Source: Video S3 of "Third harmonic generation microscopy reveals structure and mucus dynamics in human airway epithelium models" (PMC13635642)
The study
The authors use label-free third harmonic generation (THG) microscopy, excited at 1,300 nm, to image human bronchial epithelium grown at an air-liquid interface, together with the mucus above it. THG signal arises at optical interfaces and heterogeneities; in mucus it shows mucin structures and cellular debris.

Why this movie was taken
It applies the method to cultures of primary bronchial cells from a patient with cystic fibrosis (ΔF508), with different volumes of PBS put on the apical surface: (a) 0 µL, (b) 5 µL, (c) 10 µL. Imaging was 6 h after application. Each panel is a maximum intensity projection of the mucus layer (z step 1 µm), THG in grey, no stain. Circles and coloured lines appear to be the tracking overlay (TrackMate, partly manual) on debris; full track lines seem to be drawn already in the first frame. Each panel has its own clock, from 0.0 min to 50.7 (a), 54.4 (b) and 48.9 min (c), so about 1.4 to 1.6 min per frame. Scale bars 20 µm.

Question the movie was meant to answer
Does the apical PBS volume affect mucus movement in this cystic fibrosis culture, and if so how?

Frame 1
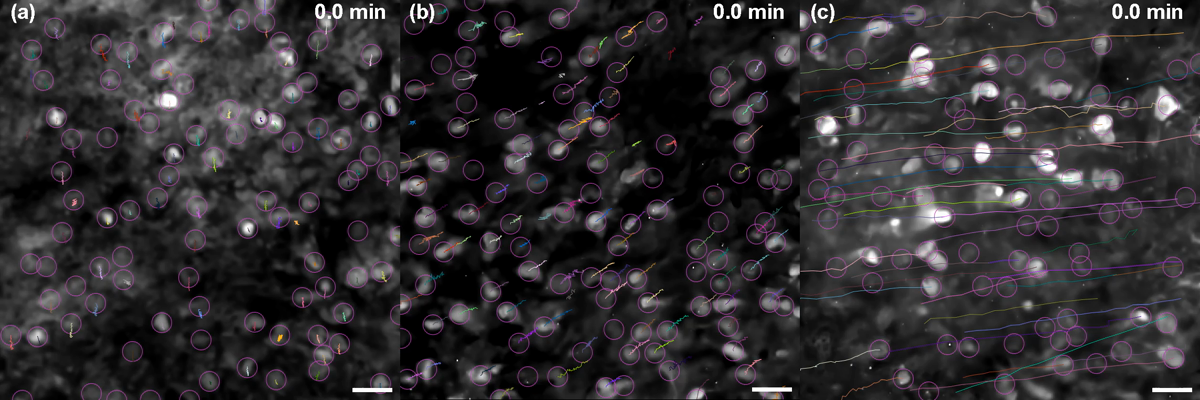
This is the mucus lying on a bronchial epithelium in which ciliated cells normally propel a gel secreted largely by goblet cells. Mucins form the gel, and a thin periciliary liquid below it gives the cilia room to beat. CFTR helps hydrate both layers by secreting chloride and bicarbonate. ΔF508 CFTR misfolds and little reaches the apical membrane, so CF mucus is typically concentrated, sticky and poorly cleared. The experiment asks whether adding liquid apically restores transport; the cilia lie outside this projection, so debris must report their work indirectly.

Six hours after application, all three cultures still carry mucus loaded with rounded bodies roughly 10 µm across, probably shed or dying cells. Without PBS, the mucus forms a cloudy, almost continuous mesh around them. With 5 µL, the gel looks sparser between bodies, and with 10 µL bright bodies with fainter tails sit in a diffuse background, which may reflect dilution, though local patchiness could also explain it. The tails could be attached mucus or movement during the z-stack.

No motion is visible yet, but the pre-drawn tracks predict short displacements at 0 µL, somewhat longer oblique ones at 5 µL, and long, nearly parallel paths at 10 µL, as expected if mucus there moves as a coherent sheet.

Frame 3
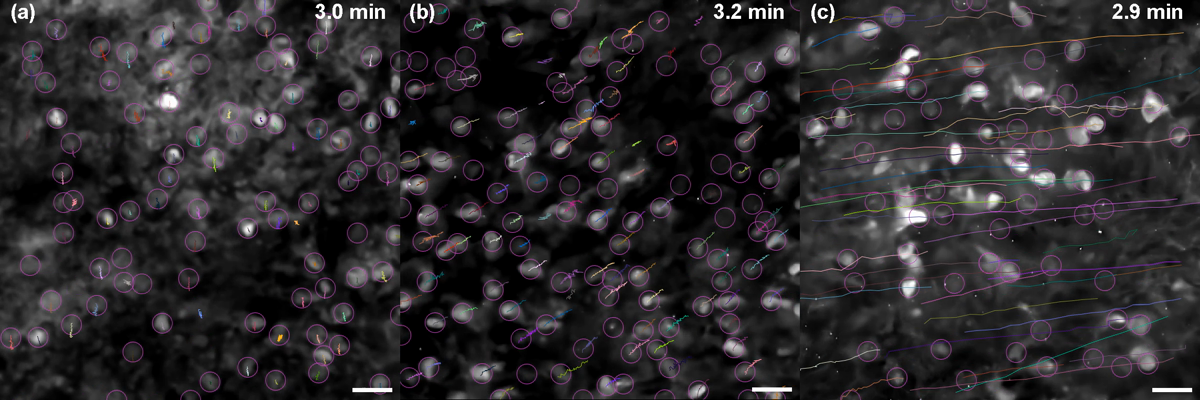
Liquid and mucus movement separate sharply at 10 µL: within 3 min, many bodies there travel about 13-14 µm along the predicted direction, roughly 5 µm/min in even steps. In the 0 and 5 µL cultures, bodies barely change position, and any 5 µL drift is at most a micrometre or two.

The mucus at 10 µL is not a rigid sheet, which refines my first reading. Bodies share a direction, but several in one region advance only about half as far or less, and a faint body slides past a bright neighbour that hardly moves. That suggests shear between depths, or bodies held by strands or mucus nearer the cells. Bodies keep their fainter tails while moving, favouring attached material, although smear during the z-stack could contribute.

Extra liquid has probably hydrated the periciliary space and loosened adhesion, letting cilia drive the gel. This is still far slower than healthy airway clearance, known to reach millimetres per minute. Passive fluid flow could also produce this drift, since cilia are unseen.

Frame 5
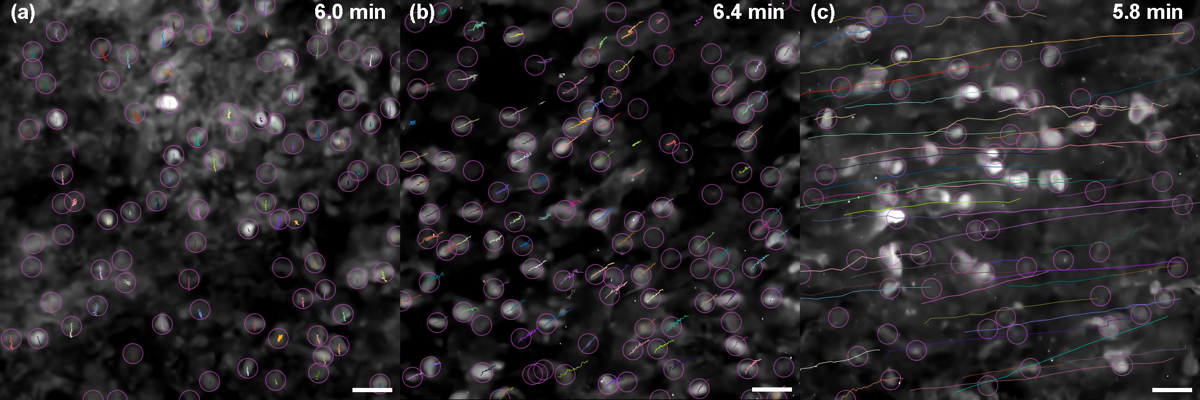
At 10 µL, mucus transport is sustained rather than a brief lurch. Most bodies cover another 11-14 µm in the same direction over 2.9 min, about 4-5 µm/min, split fairly evenly between the two steps. A steady driving force acting on loosened mucus fits this better than settling after handling, though slow liquid flow remains possible.

Unequal drag persists within that flow. One bright body advances only about 3 µm while the body behind it moves roughly 11 µm, closing their centre-to-centre gap from about 27 to 19 µm. Others advance 6-8 µm. Adherent strands or slower mucus at another depth probably hold these back. The moving bodies keep tails pointing in different directions, which supports attached mucus over simple scan smear, since smear should align with travel.

Bodies at 0 µL remain essentially in place, and those at 5 µL shift by no more than about 2 µm, so this CF gel still resists transport at both volumes.

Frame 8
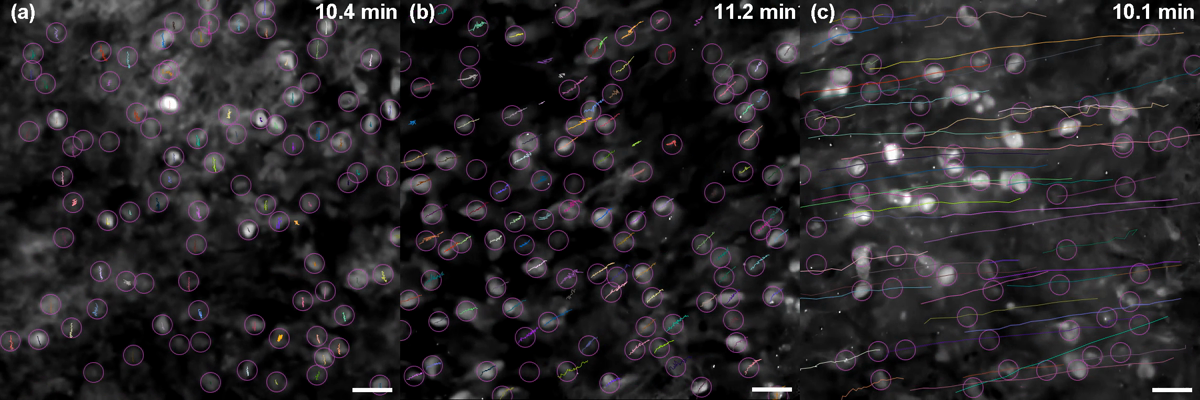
At 10 µL, the loosened mucus keeps flowing at an almost unchanged rate. Most bodies advance 18-21 µm over 4.3 min in the same direction, about 4-5 µm/min in fairly even steps, so whatever drives the gel has shown no sign of fading over 10 min. Two closely paired bodies keep their spacing as they travel about 20 µm, suggesting they ride in one coherent patch of gel or are physically joined.

The laggard described earlier is still held back, moving only about 5 µm. The body behind it closes from roughly 17 to 7 µm, and smaller bodies draw up behind both, so debris is crowding there. A persistent mucin tether is probable; a slower layer at another depth would give the same overlap in projection.

The gel at 0 µL holds its mesh and bodies in place. Bodies at 5 µL shift by only about 1 µm, but always the same oblique way, adding up to some 3 µm since the start. That gel is therefore probably creeping at around 0.3 µm/min rather than fixed, so the volume effect so far looks steep but not all-or-none.

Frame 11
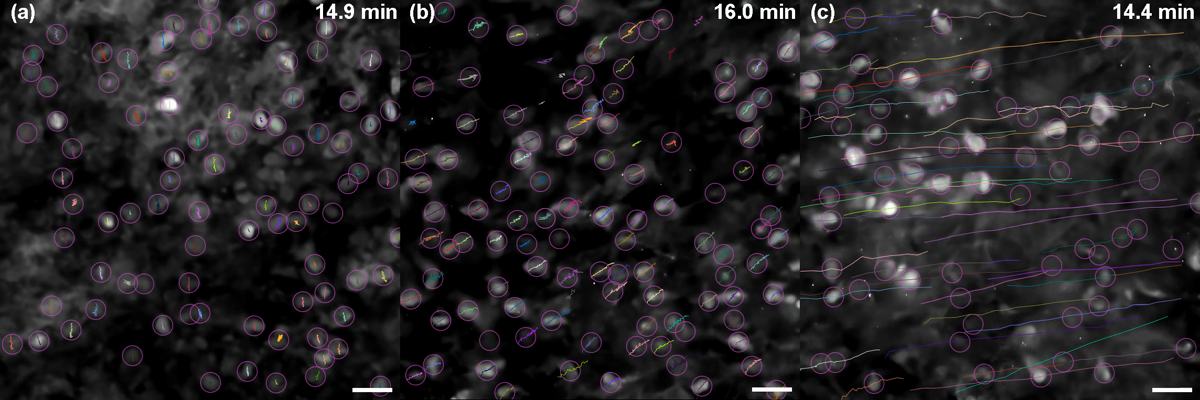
Transport at 10 µL remains steady: most bodies move another 15-20 µm in 4.3 min, about 4 µm/min, in fairly even steps. Several widely separated bright bodies travel 18-20 µm while largely keeping their arrangement, so the gel linking them probably moves as one loosely connected layer.

The laggard still makes only about 7 µm. The bodies behind it reach and overlap it by 12.9 min, and by 14.4 min one part of this cluster lies about 6 µm ahead of another. If followers have overtaken it, this weakens my crowding reading and favours layers sliding at different depths, though their identities blur during the overlap.

One travelling body dims until it is hard to find, and an elongated one becomes compact. They may be tilting or shifting in depth as the gel shears, since THG depends on how interfaces lie in the focus; dissolution is less likely this quickly.

The 0 µL gel stays essentially fixed over 15 min. The 5 µL gel keeps creeping obliquely, now about 4 µm from where it began, so it still resists transport without being fully locked.

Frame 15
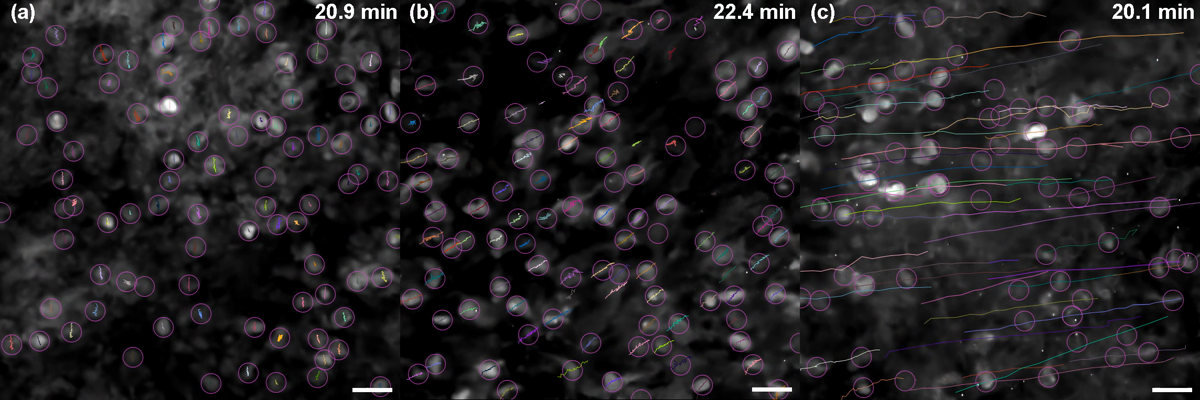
At 10 µL, the crowded cluster now comes apart, showing that mucus at different speeds slides past itself instead of piling up. The laggard advances only about 6 µm in 5.7 min, while a body that overlapped it moves roughly 33 µm and pulls clear, opening their separation from about 6 to 32 µm. A second body also emerges ahead of the laggard. This corrects my crowding interpretation: followers passed the slow body, probably at another depth. A mucin tether could still hold the laggard itself, but it does not block the gel around it.

The bulk flow continues in steady steps, with most bodies covering 20-25 µm, still about 4 µm/min. A bright body farther upstream moves only about 9 µm and brightens, while another traveller dims. Tilting or depth changes during shear could explain both.

The 0 µL mesh has moved only about 3 µm in all by 20 min. At 5 µL, bodies have crept about 5 µm along one oblique direction, so this volume loosens the CF mucus only slightly.

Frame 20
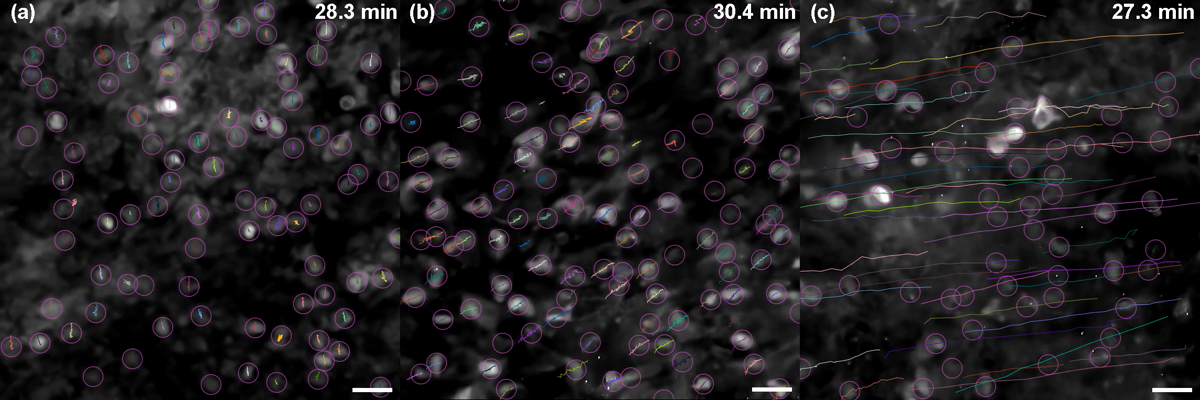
At 10 µL, the mucus keeps flowing at just under 4 µm/min, with most bodies covering 26-29 µm in 7.2 min in even steps. The brightest travellers made about 4.5 µm/min early on, so the drive has eased slightly but shows no collapse.

Shear is now clearer. One travelling body moves about 28 µm and uncovers another that stays within about 1 µm of its place, probably held by adherent mucus or close to the cells. The slow bright body farther upstream advances only about 10 µm and is overtaken by a faster neighbour, again suggesting sliding at different depths. Its steps lengthen within the interval, from about 1.5 to 2.5-3 µm, so its restraint may be loosening or stretching, although drift into a faster layer would look similar.

Along one flank of the upstream side, the mesh between bodies fades almost to background while gel farther downstream loses little. A mucus-poor stretch is probably being carried in, although a change in imaged depth could contribute.

The 0 µL gel shifts by less than about 1 µm in this interval and the 5 µL gel creeps on by about 1 µm.

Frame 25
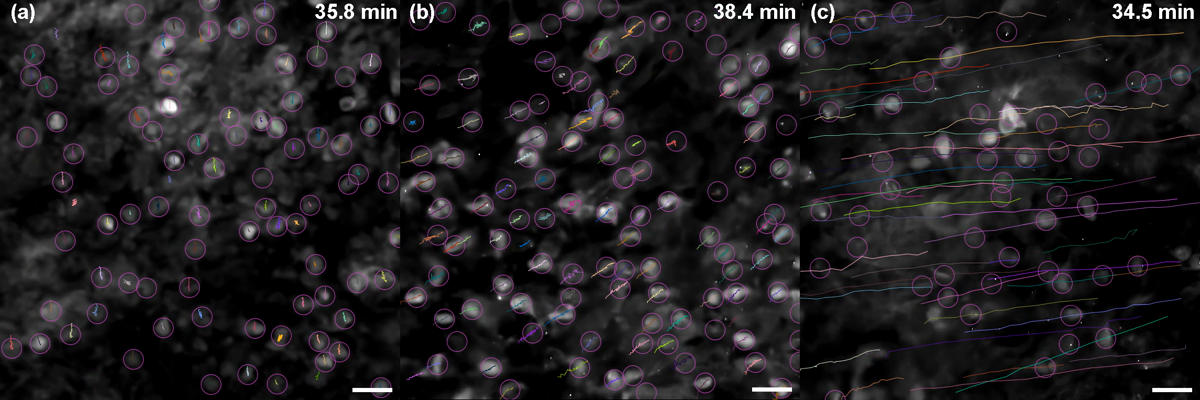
Gel at 10 µL is still being carried along at about 4 µm/min, most bodies covering 27-31 µm in even steps, and shear keeps pulling neighbours apart. Of two bodies that lay almost touching, the fast one advances about 27 µm and the slow bright one about 13 µm, so their separation grows from roughly 10 to 24 µm. The slower partner probably lies at another depth or drags on adherent mucus.

Just upstream of it, a larger ring-like body with trailing wisps covers about 16 µm, a little over 2 µm/min, much as before. It is closing on the slow bright body, so at least three speeds coexist in this small region without any restraint visibly giving way. The uncovered body still holds within about 1 µm, so firm anchorage persists beneath moving gel.

The mucus-poor stretch now takes up much of the upstream half of one flank, its front moving roughly with the flow. Sparse bodies inside it still travel at about 4 µm/min, so transport continues where little mesh remains.

Bodies at 0 µL stay nearly fixed. Those at 5 µL creep about 1 µm more, some 7 µm in all.

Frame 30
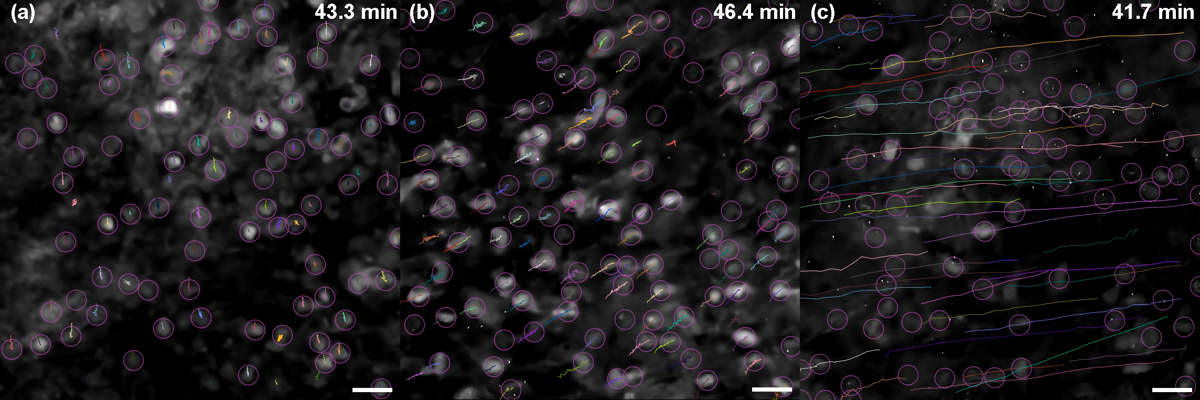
The 10 µL gel still flows at about 4 µm/min, with many bodies covering 27-31 µm in even steps. The ring-like upstream body speeds up modestly, covering about 21-22 µm after 16 µm in the previous interval. At 3 µm/min it still lags the bulk, so it has not fully joined the flow. It dims and draws level with the slow bright body, which makes only about 13 µm and is drawn out obliquely before becoming compact again. Partial yielding of attached mucus could explain this, and so could tilt or a depth change during shear; their overlap blurs the outlines.

Some mucus stays anchored: a bright traveller passes a body that shifts only 2-3 µm, and the body at the edge of the flow advances just 12 µm. The gel therefore still contains fast, slow and held material.

The mucus-poor stretch spreads farther downstream, and the remaining mesh is mostly on the other flank, around the slow bodies, and at the downstream end. Slow, adherent gel may be what persists while looser mucus is carried off.

The 0 µL gel stays nearly fixed. Bodies at 5 µL shift about 1-2 µm, roughly 9 µm since the start or 0.2 µm/min, so the volume effect remains strongly nonlinear.

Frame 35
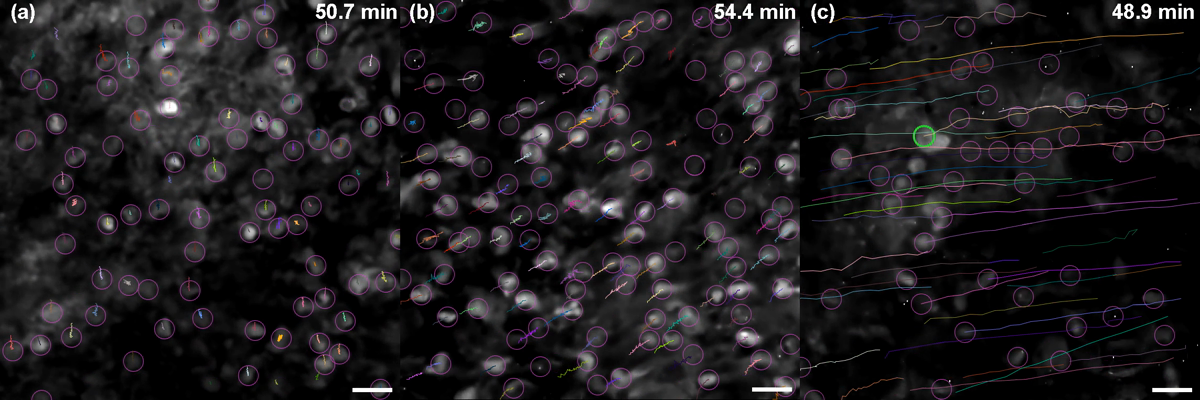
Gel at 10 µL still flows as recording ends, most bodies covering 23-31 µm in 7.2 min (about 3-4 µm/min) in fairly even steps. The sustained drive fits cilia pushing loosened mucus, though unseen cilia leave passive flow possible.

Shear persists too. The faint ring-like body moves about 22 µm and emerges ahead of its bright neighbour, which covers only 10-13 µm, so they probably ride at different depths. The body passed earlier by a bright traveller shifts no more than about 2 µm as their gap opens from roughly 13 to 37 µm; anchored mucus therefore survives beside mobile gel.

Little mesh now remains over most of one flank, yet sparse bodies there are still carried along. The blanket has thinned unevenly while its transport continues.

In this interval bodies barely shift at 0 µL and creep 1-2 µm at 5 µL. Since the start, the 0 µL field has moved together by about 5 µm, faster in the first 20 min, as expected from stage drift or settling as much as creep. Bodies at 5 µL have crept about 10 µm, or 0.2 µm/min.

Transport thus rises steeply between 5 and 10 µL, probably as hydration weakens adhesion, although one field per volume cannot exclude local differences in mucus or ciliation.

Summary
Cilia normally carry airway mucus as a gel over a thin liquid layer. CF cells with ΔF508 CFTR hydrate that layer poorly, so the gel thickens and sticks. Debris in the mucus reports its movement here, because the cilia lie outside the projection.

At 0 µL the meshwork kept nearly the same arrangement for 50.7 min; the whole field shifted by about 5 µm, mostly early, so stage drift or settling is likely. At 5 µL, bodies crept obliquely from the start, typically 10 µm (about 6-13 µm) over 54.4 min, or 0.2 µm/min. At 10 µL, debris moved in one shared direction at about 4-5 µm/min early and 3-4 µm/min at the end, without stopping over 48.9 min. Some bodies lagged or stayed anchored while others passed them, so the gel sheared. From about 20 min a mucus-poor stretch also spread in from the upstream side along one flank.

Added liquid probably weakened adhesion and rehydrated the periciliary space, letting cilia push the gel. Other CF airway cultures absorbed almost all of an added 25 µL of PBS within one to two days and stopped transporting mucus [PMC2705187], so 5 µL may have been largely absorbed within 6 h; that is a guess.

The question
Within these fields, yes: more apical PBS goes with faster mucus movement, and the rise is steep rather than proportional. Comparing 0.0 with about 6 min already separates 10 µL, where bodies move some 25 µm, from the other two. The first and last frames show the small creep at 5 µL and near-immobility at 0 µL.

The movie answers "whether" fairly clearly for these fields but "how" only partly. Each volume has one field, so local ciliation or mucus patchiness could contribute. Without visible cilia, passive liquid flow remains possible, and without healthy cultures the movie cannot show whether the response is specific to CF.

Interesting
Mucus at 10 µL slides past itself. Followers passed a laggard by 20 min, and a ring-like body overtook a slow bright one by the end. The slow one stayed near 1.6 µm/min overall; the ring-like one rose only from about 2.4 to 3 µm/min, so full release from a tether was not seen. Depth is a good candidate: a side-view movie from the same study shows bodies near the epithelium almost still while those above move. In CF pigs, elastic mucus strands made particles recoil after saline [PMC9060506]; no such backward jump appeared in the bodies followed here. Depth-resolved tracking, with mucin labelling or a reducing agent, would separate tethers from layers.

Bright debris at 10 µL becomes scarcer throughout, and the mesh on one flank almost vanishes from the upstream side, while sparse bodies there keep moving. The drift would cross roughly one field width in the recording. The flow may be clearing a mucus-rich patch, or supply upstream may vary. All three fields dim somewhat early, and a change in imaged depth could add to it, but the later loss is much larger at 10 µL and uneven. I am fairly sure of the decline, less of its cause. Wide-field mapping with the depth range checked would test this.

Strands and bodies at 5 µL lie weakly aligned, within about 10-15° of the creep direction. Such slow movement should hardly smear a scan, so the gel may be stretched by weak ciliary force. My confidence is low to moderate. Imaging the cilia beneath and measuring strand orientation before and after stopping their beat would test it.

